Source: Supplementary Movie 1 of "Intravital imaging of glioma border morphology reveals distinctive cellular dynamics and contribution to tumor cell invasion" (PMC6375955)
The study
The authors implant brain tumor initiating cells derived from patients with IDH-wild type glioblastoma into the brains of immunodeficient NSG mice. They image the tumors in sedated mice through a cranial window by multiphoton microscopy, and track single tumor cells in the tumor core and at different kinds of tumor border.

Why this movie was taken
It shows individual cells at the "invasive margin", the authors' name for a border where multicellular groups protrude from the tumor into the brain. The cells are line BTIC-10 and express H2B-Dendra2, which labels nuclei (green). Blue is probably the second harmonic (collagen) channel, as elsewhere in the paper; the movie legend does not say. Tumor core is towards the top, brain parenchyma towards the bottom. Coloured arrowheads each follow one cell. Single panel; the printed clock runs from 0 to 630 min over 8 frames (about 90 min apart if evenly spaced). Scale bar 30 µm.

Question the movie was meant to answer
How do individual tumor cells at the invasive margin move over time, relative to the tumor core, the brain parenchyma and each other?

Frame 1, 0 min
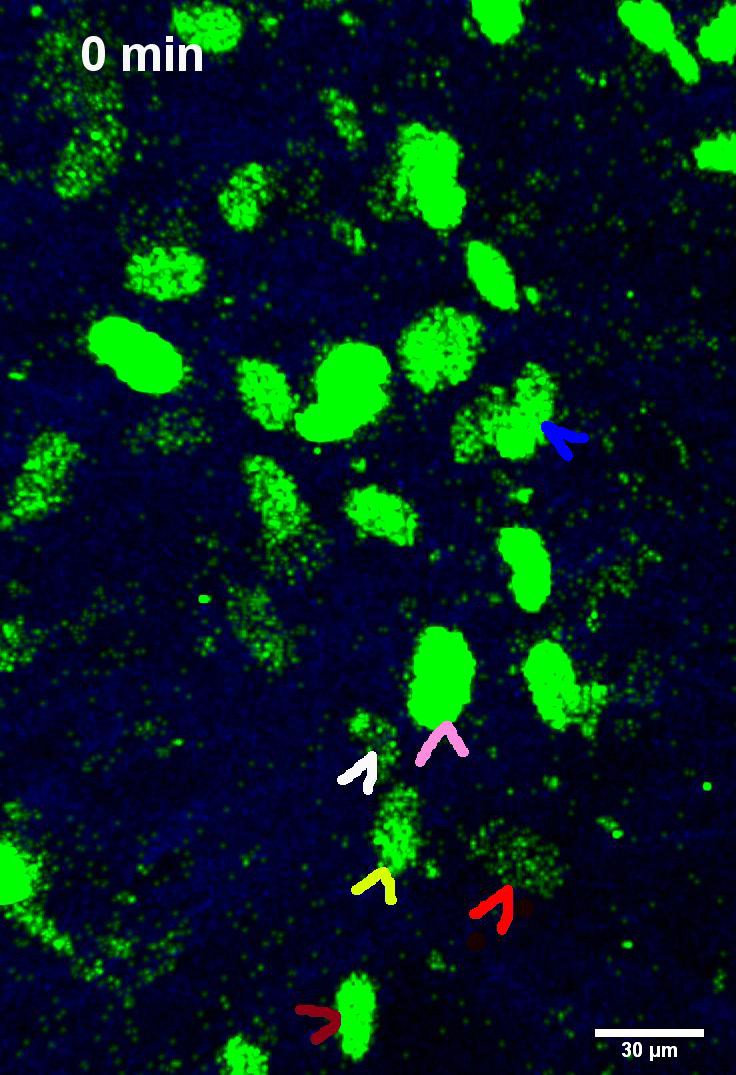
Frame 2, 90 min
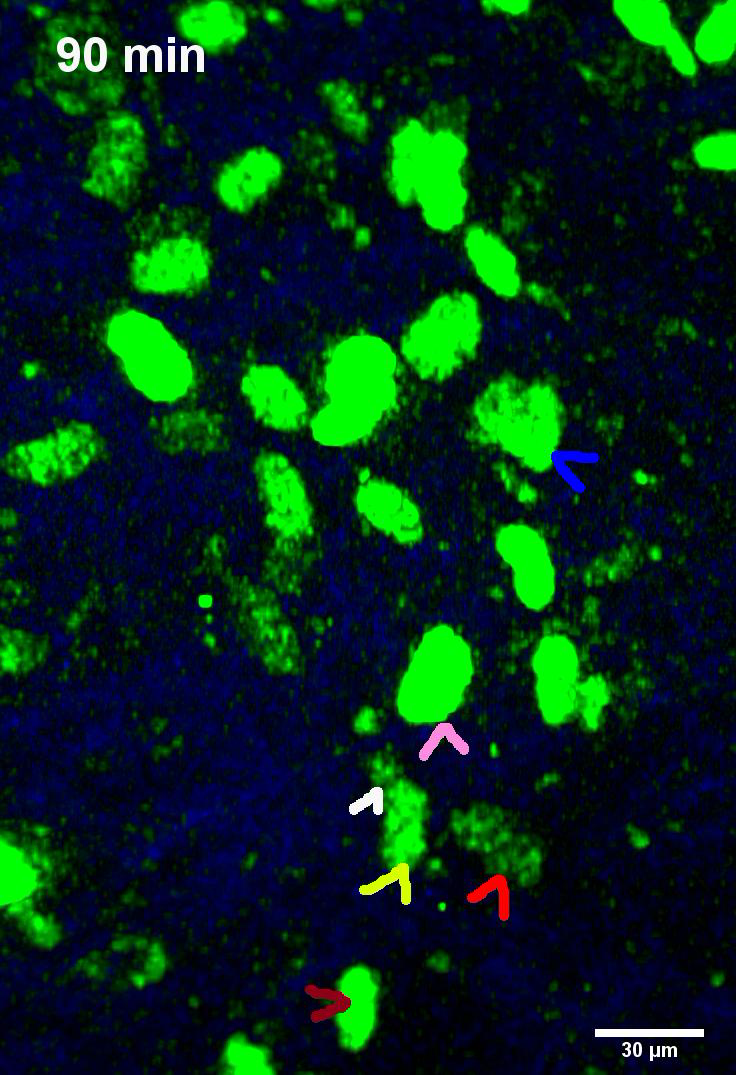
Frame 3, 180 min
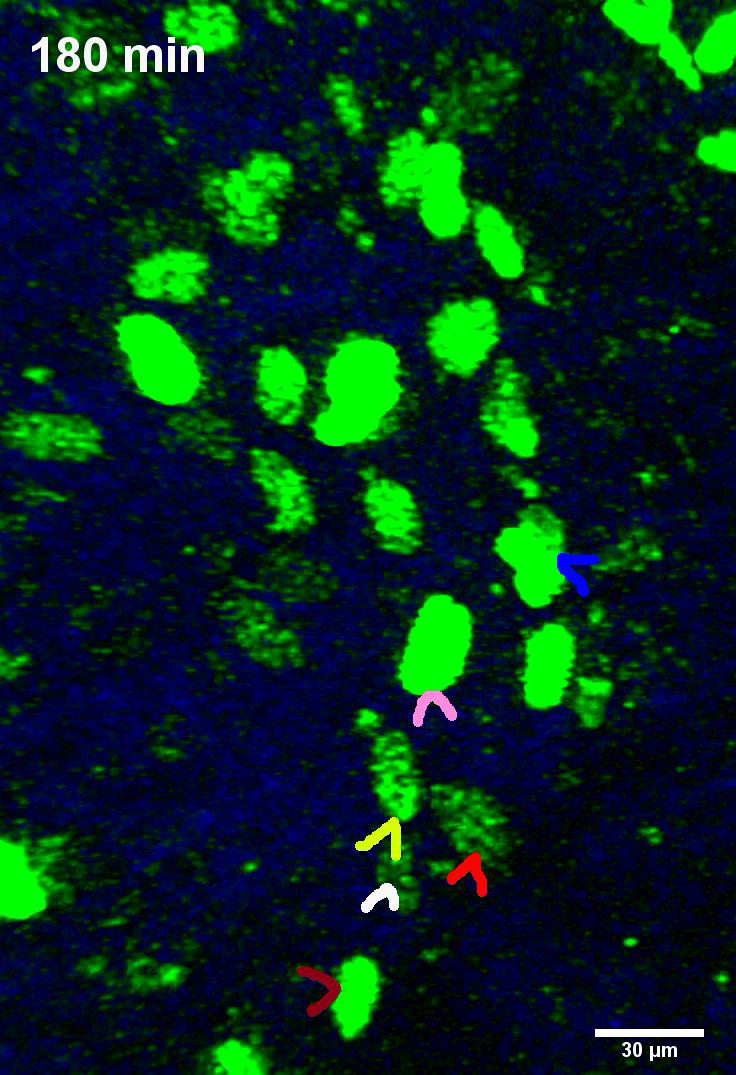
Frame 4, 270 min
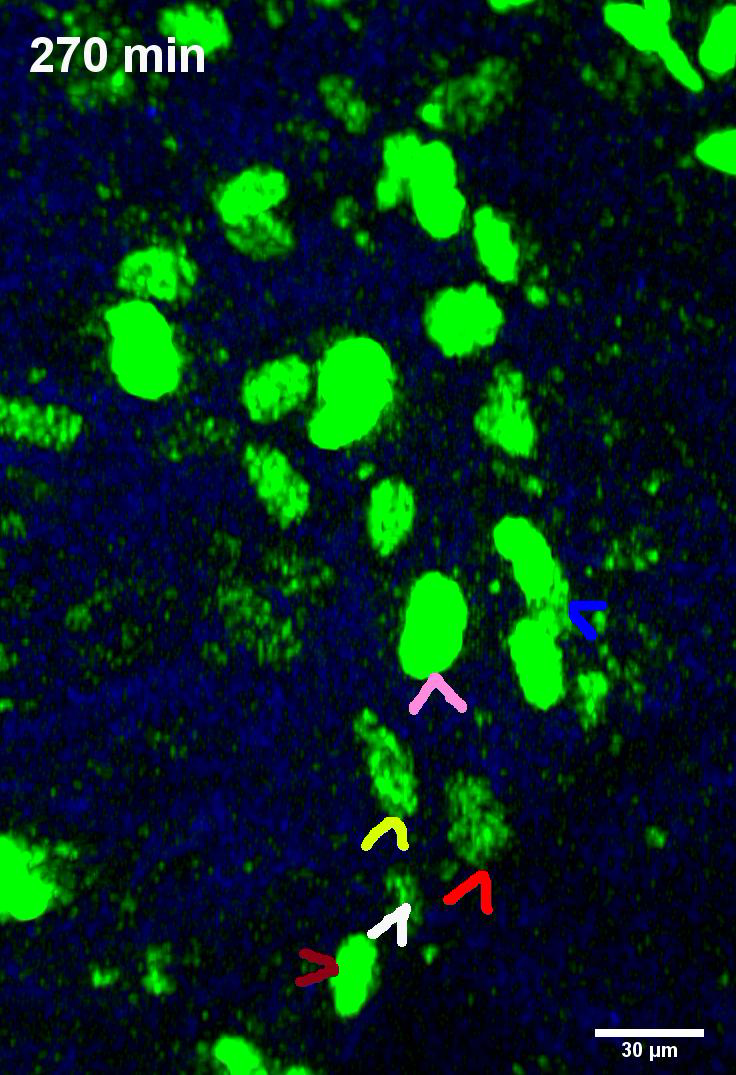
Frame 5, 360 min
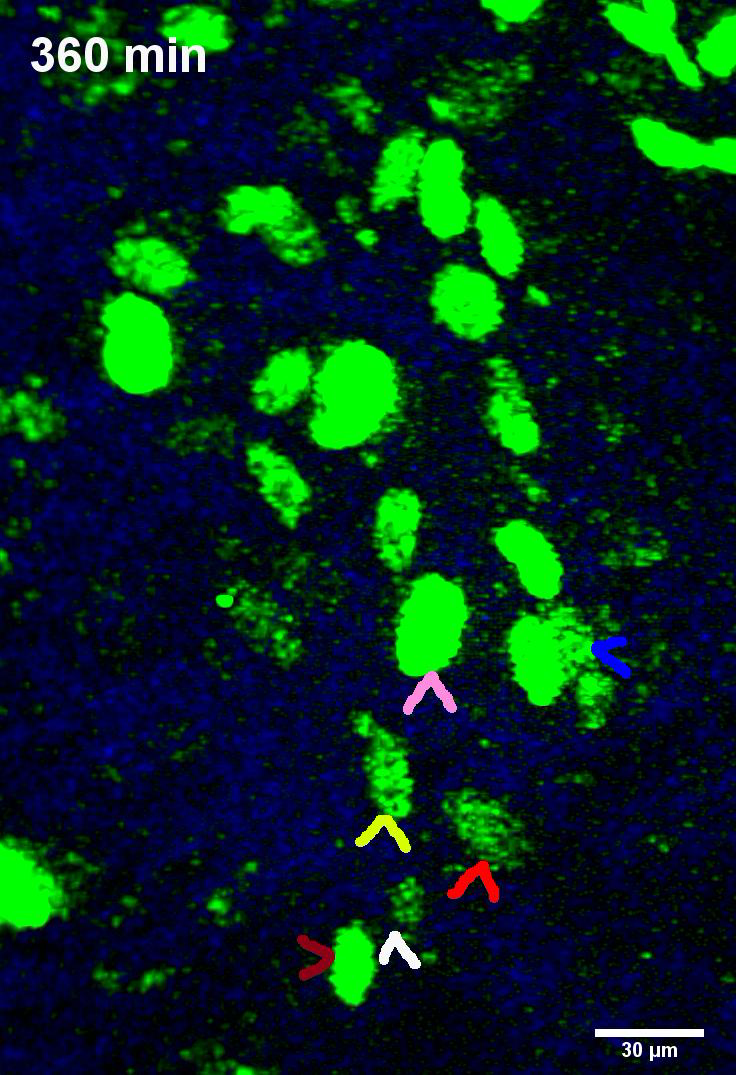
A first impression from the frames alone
Nuclei turn in place well before they make a long step. Seen: the dim nucleus starts oblique, turns gradually until nearly parallel to the core-to-brain axis by 270-360 min with only a few µm of travel, then leaves its spot by 450 min. The flank nucleus swings from shallow to steep by 270-360 min almost in place, then moves about 17 µm in the next interval and is oblique again by 630 min. Inference: slow reorientation, perhaps as a new leading process forms, may predict a jump hours ahead. Squeezing by neighbours or tilt in depth could give the same picture, and pink tilted long before its main step, so the lead time is not fixed.

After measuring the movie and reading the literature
Tumor nuclei turn in place; no jump forecast
In one movie of a glioma in a living mouse brain, at least three of ten tracked cell nuclei turned by tens of degrees while hardly moving, but a larger turn was followed by a long move in only 1 of 14 intervals.

Do glioma nuclei turn toward a new direction hours before a long move? First, what could not be tested: this is the paper's only movie, it labels nuclei only, and it is a flat rendering of a volume. Cause, 3D rotation and repetition elsewhere stay open.

Turning in the projected images is real in three of ten tracked nuclei. The dim nucleus goes from 62 to about -5 degrees off the core-brain axis while travelling about 5 µm. The flank nucleus goes from 57 to 10 degrees within about 7 µm. A nucleus on the right (H) turns 38 degrees with almost no travel. Dim and flank angles barely change with threshold. A fourth, on the left, may turn about 100 degrees but is poorly separated. Whole-field rotation is excluded because H turns the other way; a local swirl is not. The flank nucleus also widens at constant length, so part of its swing may be roll in depth.

What follows the turning differs. One of the three clear cases makes a visible long step: flank moves 13-14 µm after drift correction, but 41-49 degrees away from the direction it had just turned to (29 without correction). H never steps. Dim cannot be followed, because saturated pink moves onto its place. It may be hidden, or it may have slipped past pink to form the upper half of the yellow-marked body, which then grows from 265 to 420 µm² and shows a waist. That second reading would be one turn-then-go case, with unproven identity.

Across all tracks, turns of at least 12 degrees preceded a step over 6 µm in 1 of 14 intervals, smaller turns in 4 of 28. Rotation and next step do not correlate (Spearman 0.13, p = 0.42), nor does cumulative rotation, under three drift treatments. A planted strong link was always detected, a weak one rarely, so only a strong rule is excluded. Against my reading, steps over 4 µm ran nearer the nuclear long axis than chance under one drift correction (13 steps, p = 0.036), not under another (5 steps, p = 0.14). That is ordinary alignment with movement, and says nothing about lead time.

The source paper tracks positions and reports direction changes and leader-follower exchange, but no nuclear angle in Figs 1-4 or Supplementary Figs 2-6. The nearest paper opened shows that nuclear orientation and motility can separate in fibroblasts. What remains new is a small description: slow turning in place in three nuclei of one strand. The forecast of jumps is not supported. Original stacks and a membrane label would decide the dim nucleus.

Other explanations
1) Turn first, then step along the new axis (first reader). For: flank steps after turning (1 of 3 clear cases), and steps tend to lie near the long axis. The dim nucleus may be the upper part of the yellow-marked body in frame 6, which grew from 265 to 420 µm² and from 30 to 45 µm long, has a waist, and whose signal rose from 600k to 1015k (dim alone 624k). That would be a move of roughly 30-35 µm along its aligned axis. Against: identity unproven, flank stepped 29-49 degrees off its axis, H never stepped, 1 of 14. 15%.
2) Dim nucleus only hidden under pink. For: pink covers the spot in frames 6-8. Against: with drift alone 0.60, 0.71 and 0.78 of it is hidden; full hiding needs 3.3-4.9 µm extra displacement; it leaves the yellow enlargement unexplained. For this nucleus: hidden 40%, passed pink 45%, left in depth 15% (judgement).
3) 3D tilt or roll in projection. Likely contributes to flank (short axis widens); dim keeps its dimensions to frame 5. 30% as a substantial contributor.
4) Field rotation or local tissue swirl. Whole-field rotation is rejected: H and F turn the opposite way. A local swirl is not fully excluded, since dim, flank, leftE and slightly Gup turn in the same sense. 10%.
5) Squeezing by neighbours: untestable without a membrane label. 15-20%.
Rivals 3-5 can coexist with the best explanation, so figures do not sum to 100%.

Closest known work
Nearest opened: PMC6373915 (passages), fibroblasts on wrinkling substrates. Same: nuclear long axis measured against motility over time. Differs: 2D culture, imposed topography; Golgi position precedes nuclear reorientation, and ROCK inhibition abolishes both while motility persists, so nuclear angle and motility can separate.
PMC9232499 (opened at passages): glioma oncostreams, aligned cells moving in opposite directions, with intravital imaging. Same: alignment and two-way motion. Differs: population alignment; no single-nucleus turning seen in the passages read.
PMC6818150 (opened at passages): U251 cells in brain slices pull at the leading edge; no nuclear rotation in passages read.
PMC3972233 (abstract only): nuclear motility in patterned glioma cells.
PMC7490296 (abstract only): neurons alternate process extension and cell-body translocation.
PMC6375955 (opened): source paper; positions only.
Left as new: a description of slow in-place turning in 3 of 10 nuclei of one invasive strand in vivo. It is a modest descriptive addition.

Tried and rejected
Threshold artefact: rejected for dim and flank, stable over four thresholds. Whole-field rotation: rejected, H and F turn oppositely. Drift: real in frames 5-6; all tests repeated with three drift treatments. Lagged, cumulative, alignment and same-interval tests: null. A planted-link control shows these find strong but not weak links. Limits: angles for touching nuclei were chosen by hand from the segmentations; permutations do not fully remove dependence between intervals of one nucleus. Results against my reading: step axes lie nearer the nuclear long axis than chance in one of the three drift treatments for steps over 4 µm (p = 0.036; another 0.05; third 0.14); multiple tests were not corrected. Occlusion and signal-sum tests did not settle the dim nucleus; signal is saturated and display-scaled.

